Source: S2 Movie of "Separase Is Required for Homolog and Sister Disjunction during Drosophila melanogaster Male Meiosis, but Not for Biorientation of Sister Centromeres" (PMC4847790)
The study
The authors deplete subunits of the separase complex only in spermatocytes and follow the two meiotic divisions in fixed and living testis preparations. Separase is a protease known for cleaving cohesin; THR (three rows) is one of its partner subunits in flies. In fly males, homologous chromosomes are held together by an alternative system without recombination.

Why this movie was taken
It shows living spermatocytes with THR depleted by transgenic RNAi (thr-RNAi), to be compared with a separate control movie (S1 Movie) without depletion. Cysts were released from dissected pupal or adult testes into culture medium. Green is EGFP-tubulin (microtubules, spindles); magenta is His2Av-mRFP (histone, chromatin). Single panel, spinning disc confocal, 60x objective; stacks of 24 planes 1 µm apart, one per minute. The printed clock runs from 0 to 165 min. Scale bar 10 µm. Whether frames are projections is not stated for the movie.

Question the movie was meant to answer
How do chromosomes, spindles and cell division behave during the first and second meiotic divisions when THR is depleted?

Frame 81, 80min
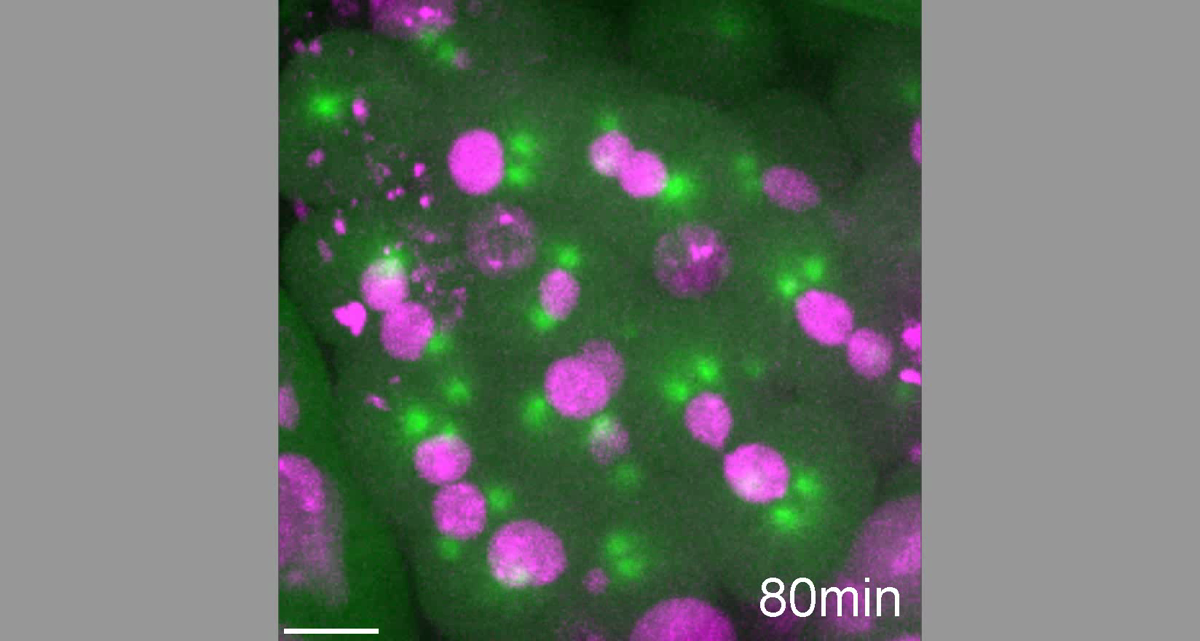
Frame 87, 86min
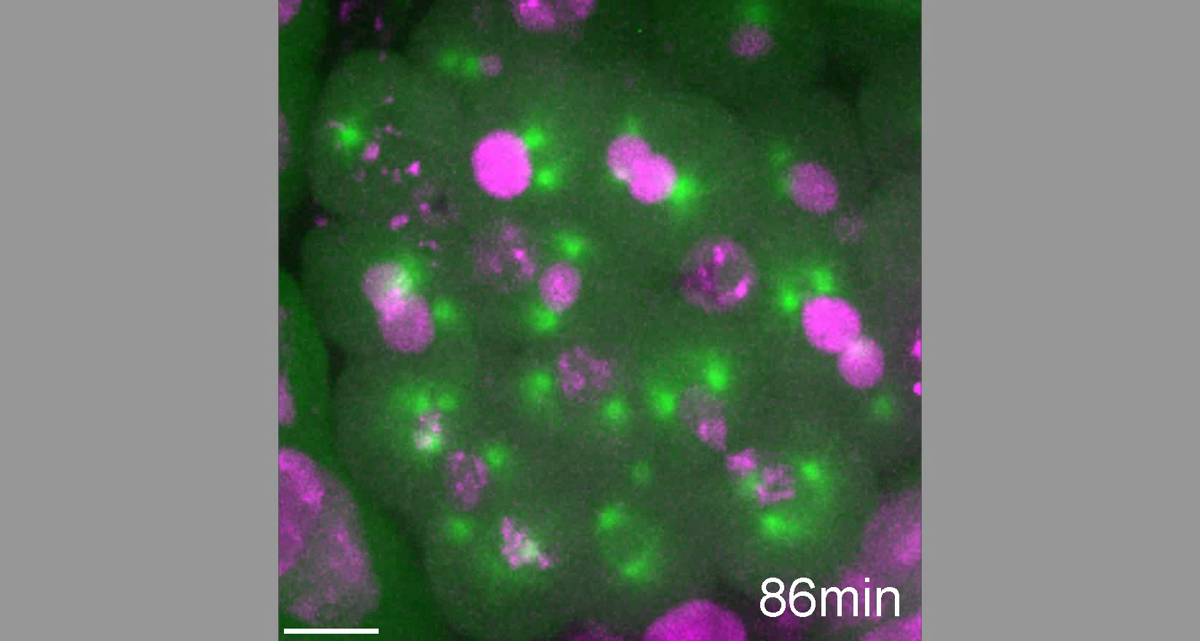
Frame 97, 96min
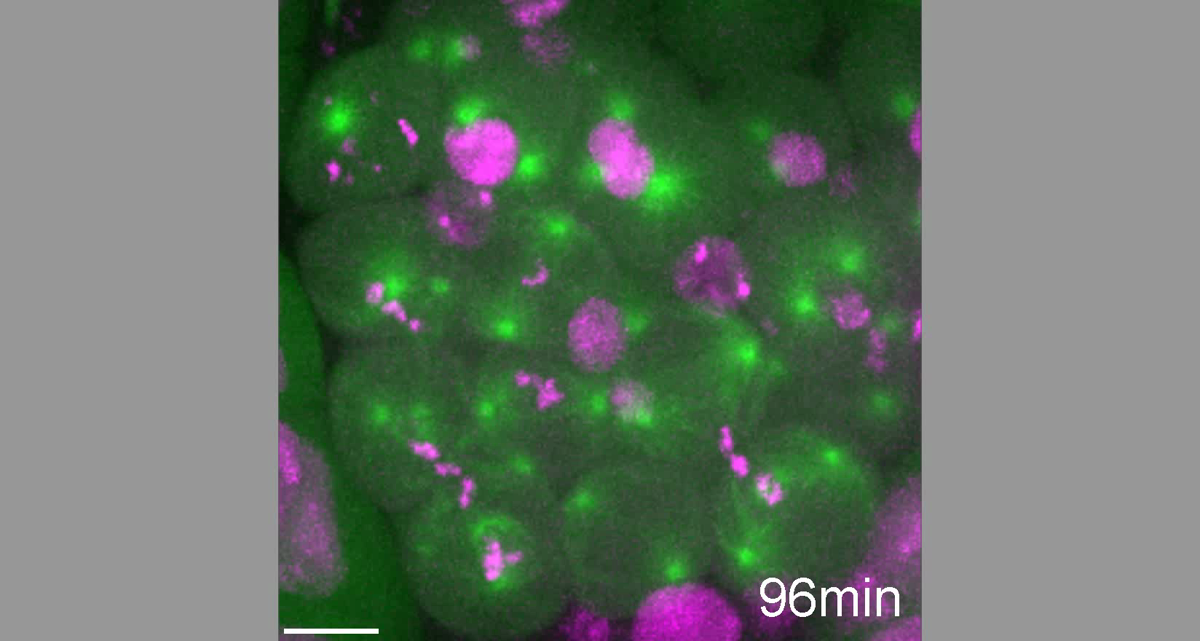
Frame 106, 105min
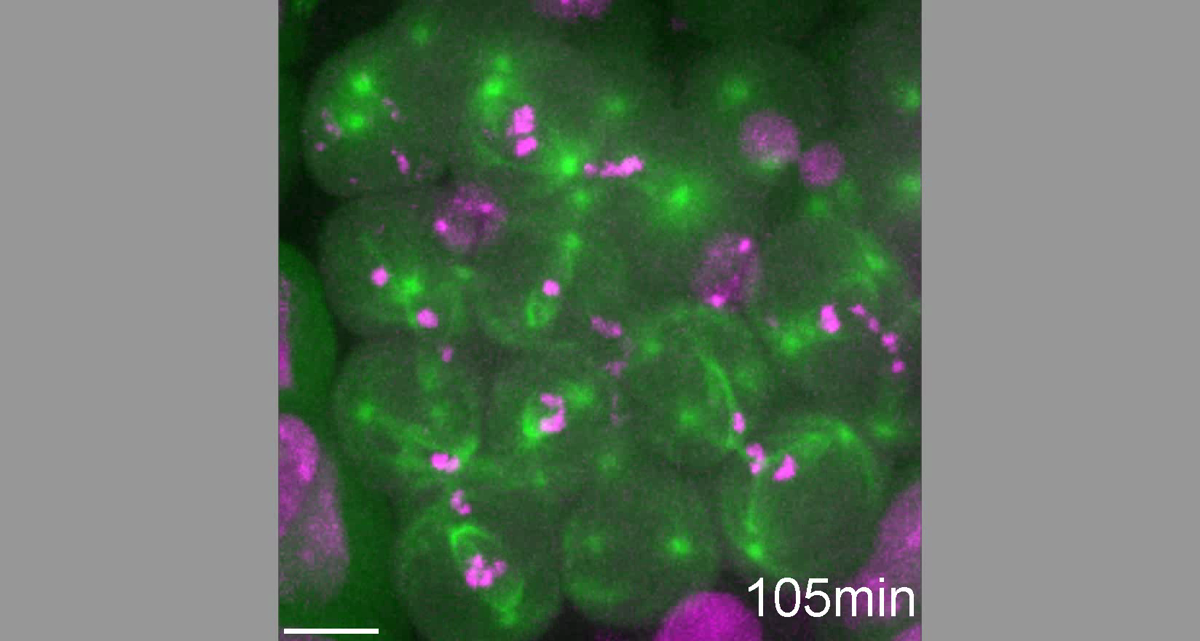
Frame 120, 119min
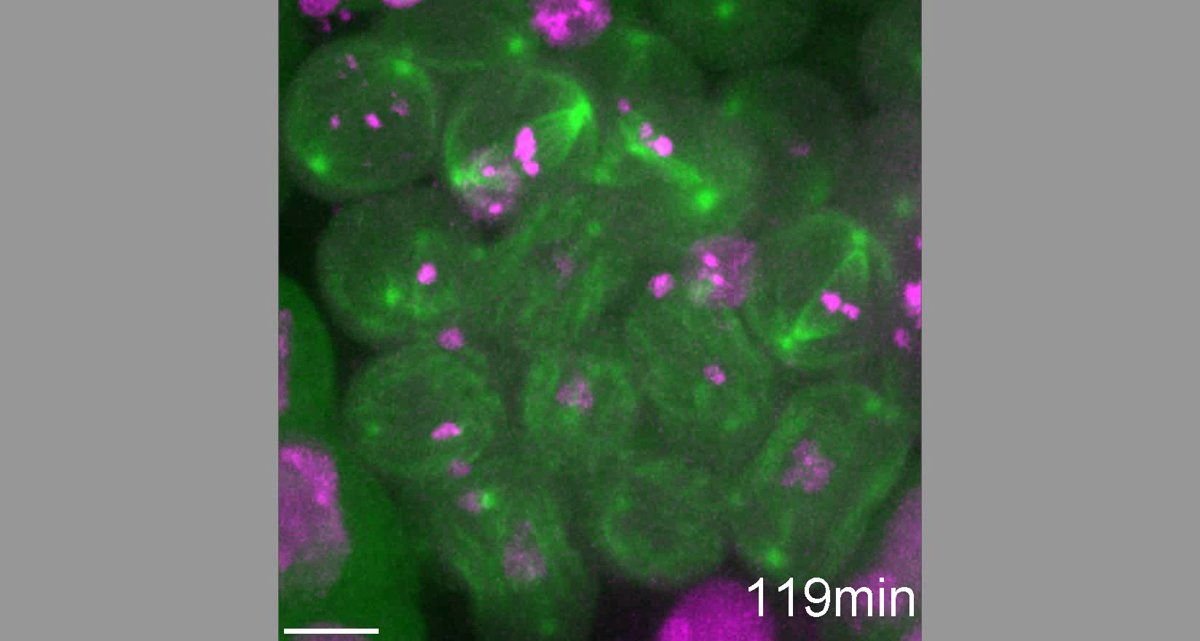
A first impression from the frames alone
Two chromatin-poor daughters run the meiosis II microtubule programme but end differently: one elongates and probably cleaves, the other stays round. Seen: both daughters set up two tubulin poles without a recognisable nucleus. In the lowest cell's daughter, the poles part by about 92 min, peripheral bundles curl round the cell at 113-122 min while its sister exits meiosis II, and by about 136 min a central tubulin haze remains with no clear furrow. The upper-left cell's daughter elongates at 132-136 min, forms midzone bundles and then appears as two lobes with a waist-shaped tubulin remnant at 141-151 min. Established: centrosome-derived spindles without chromosomes are known in fly spermatocytes. Inference: cell-cycle timing and pole separation need little or no local chromatin, but elongation and midzone assembly may need something one daughter had, such as a residual chromosome fragment, better pole spacing, or midzone components delivered through an intercellular bridge. The pair works as an accidental natural experiment on the minimum needed for a furrow.

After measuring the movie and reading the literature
Near-DNA-free fly cells: one divides, one probably does
Of two fly sperm-precursor cells left with little or no visible DNA, one visibly divides in two, and the other, which seems to stay round, most likely also divides but is seen end-on so that its furrow is hidden.

What cannot be shown comes first. The movie gives no focal stack, so the lower cell's furrow is untestable here, and the size test failed on end-on cells known to divide.

When separase activity is missing, homologs do not part in the first meiotic division and some furrows leave nearly all the chromatin in one daughter. The first reader picked out two nearly empty daughters and proposed that one cleaves in meiosis II while the other stays round.

One of the two visibly cleaves. The upper-left daughter separates its asters from 2.7 to about 14 µm, lengthens with its sister at 132-136 min to a pole distance of 23-25 µm, furrows at 137-140 min and leaves two lobes joined by a tubulin remnant. It shows brief red specks that look like debris and no interphase nucleus.

The 'round' cell is probably dividing end-on. Its poles part to 12.3 µm, then draw together in projection to 9.0 µm, as when a spindle tips towards the viewer. Its outline shrinks from about 155 to 113-121 px and is mostly near 130 px afterwards; a second fit drops likewise, as in the known cleaver, but with contrary frames. Tubulin forms a ring, contracts to a focus, and resolves into a compact spot and a separate aster, as in 3 of 3 end-on dividing cells examined: one primary here and two control cells. True furrow failure remains possible, at about one in six.

The proposed cause points the wrong way. The 'round' daughter seems to have inherited a micronucleus with about 5% of its sister's histone signal; the cleaving one shows none. Nor does missing His2Av prove missing chromosomes: in S8, stray centromere dots carry almost no histone signal, and Fig 4A shows the same. 'Chromatin-free' is not established for either cell.

What remains seen is that one cell with no visible nucleus forms asters, elongates, builds a midzone and cleaves. The source paper mentions anucleate daughters, but no passage read or figure opened (Figs 1, 3, 4; S1, S3, S4) follows one through meiosis II. The nearest paper opened, PMC8870657, says that fly secondary spermatocytes assemble bipolar spindles without chromosomes; the primary report, Bucciarelli et al. 2003, whose title adds cytokinesis, could not be opened. Synchrony with sisters might reflect shared cytoplasm, which is untested. The contrast is best read as a viewing-angle effect, and the rest as a known phenomenon.

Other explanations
1. True furrow failure in the lower daughter (about 17%). For: no furrow seen, single outline, noisy late sizes. Against: shrinkage at anaphase and ring-to-spot sequence matching 3 of 3 end-on dividing cells.
2. The cleaving cell had more chromatin, which enabled the furrow (about 5%). Against: no visible nucleus before division, whereas the 'round' cell seems to have owned a micronucleus, the reverse of the prediction. For: red in the lower product at 143-147 is not firmly assigned.
3. The upper cell's midzone is borrowed from a neighbour (about 5%). Against: outline, furrow, two poles and remnant move together over 10 min.
4. The cells are not really chromosome-free (about 50% lower, 25% upper). For: in S8, centromere dots outside the main chromatin mostly carry His2Av below 2 SD (range 0.2-5.7), versus roughly 7-40 SD for dots on the main mass; lower cell's micronucleus. Against: no red detected later, weak evidence given S8.
5. Specks in the upper cell are chromatin (about 10%). Against: they change every minute and resemble debris outside the cells.

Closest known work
Nearest opened: PMC8870657 (review, passages): solofuso and fusolo secondary spermatocytes nucleate asters and assemble bipolar spindles without chromosomes. Same cell type and outcome; chromosomes are lost by a different route.
PMC317275 (passages): cites fusolo secondary spermatocytes as revealing the centrosome-derived spindle.
Primary source, Bucciarelli et al. 2003, J Cell Biol, 'Spindle assembly and cytokinesis in the absence of chromosomes during Drosophila male meiosis': NOT opened (a guessed id failed); known by title and citing passages.
PMC4847790 (source, opened): anucleate daughters noted, fate not followed.
PMC4042853 (term search): nothing found.
Left as new: live timing of one visible division beside its sister, n = 1, in separase-depleted cells.

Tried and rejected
Size control on end-on cells with known division: failed twice, whole-outline fit and arc fit (S1 cell unusable after anaphase). The arc fit overestimates size before division and has contrary late frames in the lower cell. Automatic pole picking in the lower cell after clock 109: unreliable, later positions by eye. Red specks in the upper cell as chromosomes: rejected as transient. S6 and S8 as repeats: no tubulin. A non-dividing cell as size control was not run.

